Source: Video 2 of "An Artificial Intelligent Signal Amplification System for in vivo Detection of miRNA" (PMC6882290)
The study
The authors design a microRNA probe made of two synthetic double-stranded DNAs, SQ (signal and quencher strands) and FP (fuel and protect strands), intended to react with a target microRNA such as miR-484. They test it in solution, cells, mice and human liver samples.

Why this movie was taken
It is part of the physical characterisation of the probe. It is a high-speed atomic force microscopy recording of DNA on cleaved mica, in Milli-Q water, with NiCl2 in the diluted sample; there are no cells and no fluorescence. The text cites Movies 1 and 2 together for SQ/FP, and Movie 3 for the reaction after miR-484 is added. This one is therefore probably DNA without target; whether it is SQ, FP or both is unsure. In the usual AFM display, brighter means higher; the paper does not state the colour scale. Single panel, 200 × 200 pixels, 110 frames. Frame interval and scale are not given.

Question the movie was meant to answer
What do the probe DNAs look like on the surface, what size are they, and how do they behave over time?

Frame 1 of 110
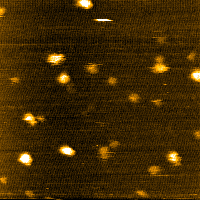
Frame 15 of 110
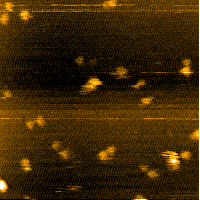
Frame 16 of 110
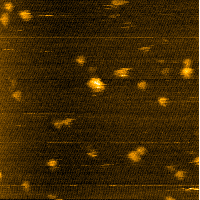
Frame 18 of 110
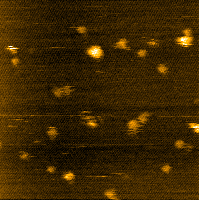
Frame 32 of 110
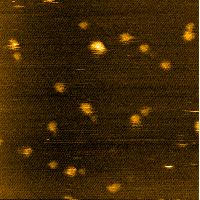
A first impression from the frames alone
Tall material may be depleted by scanning and richer on newly exposed mica. Seen: frame 1 has several tall particles, but by frames 16-32 nearly all particles in the same area are low. The strips exposed at frame 73 (left) and frames 104-106 (left and top) bring in several tall, compact particles at once. Some of these stay solid to the end. Inference: repeated scanning may sweep weakly held clumps out of the imaged square and pile them at its border, so the low-particle surface would be partly made by the measurement. That matters for comparing this movie with the target-added movie. Against it: tall traffic rises again around frames 50-69, and the strip exposed at the bottom by frame 18 held mainly low particles.

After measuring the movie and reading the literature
Tall particles come and go despite repeated scanning
In this atomic force movie of short DNA on mica, tall blobs do appear when new surface comes into view, but they also keep landing on and leaving surface already scanned many times, so lasting removal by the scanning tip is not shown, although a modest effect is not excluded.

The decisive tests, a zoom-out to look for a cleared square and a change of tip force, cannot be run on this file. The test that can be run, fresh against scanned surface, came out undecided and leaning toward the first reader: 9 tall particles in 3.89 x 10^4 px2 of fresh surface and 13 in 11.16 of old, ratio 1.98, interval 0.75 to 5.0, p 0.09. A 2-fold excess would have been found only 37% of the time.

The movie shows short duplex DNA on mica in water, by its caption the fuel/protect duplex. Low particles mostly stay put; tall ones are often clipped to white. My first map of the field was wrong: a sideways jump of 30 px during frame 15 was missed. All position-based numbers here come from the corrected map.

What was seen is partly right. Tall particles fall from about six to three per frame between the start and frames 16-45, and new surface at frames 73, 104 and 106 carries tall particles. The surface exposed at frames 16, 18 and 99 carries only one each, near threshold.

Lasting depletion does not follow. In surface scanned at least 14 times, tall density went from 0.67 per 10^4 px2 (frames 16-18) to 1.87 (47-71) and 1.71 (106-110), against about 1.6 at the start. In surface scanned at least eight times I count 25 arrivals and 23 departures. Fourteen of 49 tracks were low in some frames and tall in others, and 12 of them switched both ways. Two tall particles of frame 1 became low at about frame 15, leaving a low particle in the same place, and turned tall again later. One tall particle lasted from frame 1 to 102, and both exposed at frame 73 stayed tall almost throughout. No pile of tall particles lines the old border.

The best reading is two-way traffic of loosely held tall material, about 60%. Modest early tip removal on top of it is about 25%; tip removal of weak bonds in high-speed AFM is known. Steps in feedback take about 10%, though low particles hold their height. A lasting sweep with a rim is about 5%. What the material is remains untested; nickel deposits over 2 nm are documented on such mica.

Movie 1 changes contrast; Movie 3 leans one way early and neither late, on registration not rechecked. The paper reports only particle size. Fig. 2F appears to be frame 1, a tall-rich frame.

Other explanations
1. Modest or short-lived tip removal of the weakest tall objects in the first ~10 scans, on top of the traffic: about 25%. For: frames 1-14 fall, <5-scan bin, ratio 1.98, frame 104, Movie 3 early part. Against: ratio CI includes 1; Movie 3 late part shows none; tall density in old surface returns to its starting level by frames 47-71.
2. Lasting sweep with a pile at the border (the first reader's reading): about 5%. Against: 25 arrivals against 23 departures in scanned surface; no rim; tall particles that endure tens of scans.
3. Tip change or feedback/baseline steps: about 10%. For: baseline steps in frames 15, 17, 72, 98, 103, 105, and two tall sites drop at frames 14-15. Against: low-particle height stays at 61-75 grey units from segment to segment to frame 102 while single neighbours switch, and most switches fall in other frames.
Nickel precipitates are a rival for identity: documented as round deposits >2 nm on nickel-treated mica, with smaller ones increasing over time.

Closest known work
Nearest: PMC7496922 (passages opened): HS-AFM scanning removes streptavidin from biotin on DNA origami, followed over time and at several line rates. Same: the tip can dislodge bound objects in time-lapse. Differs: defined bond and varied settings with a measured decay; here one setting, undefined tall objects and no lasting decay.
PMC12478299 (passages opened): Ni2+ on mica gives round deposits >2 nm beside DNA. Same: 10 mM nickel. Differs: long DNA, buffered, separate images.
PMC3045926 (abstract only): raster scanning pushes nanoparticles.
Left as new: nothing established; only the description that single low sites in this movie turn tall and back.

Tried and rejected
First map, built frame to frame: wrong by 30 px after frame 14; its pooled ratio (1.49, p 0.27), 59/64 event counts and 'losses at frame 15' were discarded and redone. Rim search: none. Movie 1 as replicate: confounded by fading contrast. Movie 3: its two segments disagree. Duplicate frames: none. Tests that the claim needs and that cannot be run here: zoom-out after long recording, several tip forces, and an unscanned control area over the same time. Literature searches for swept areas of DNA on mica found only the papers listed.

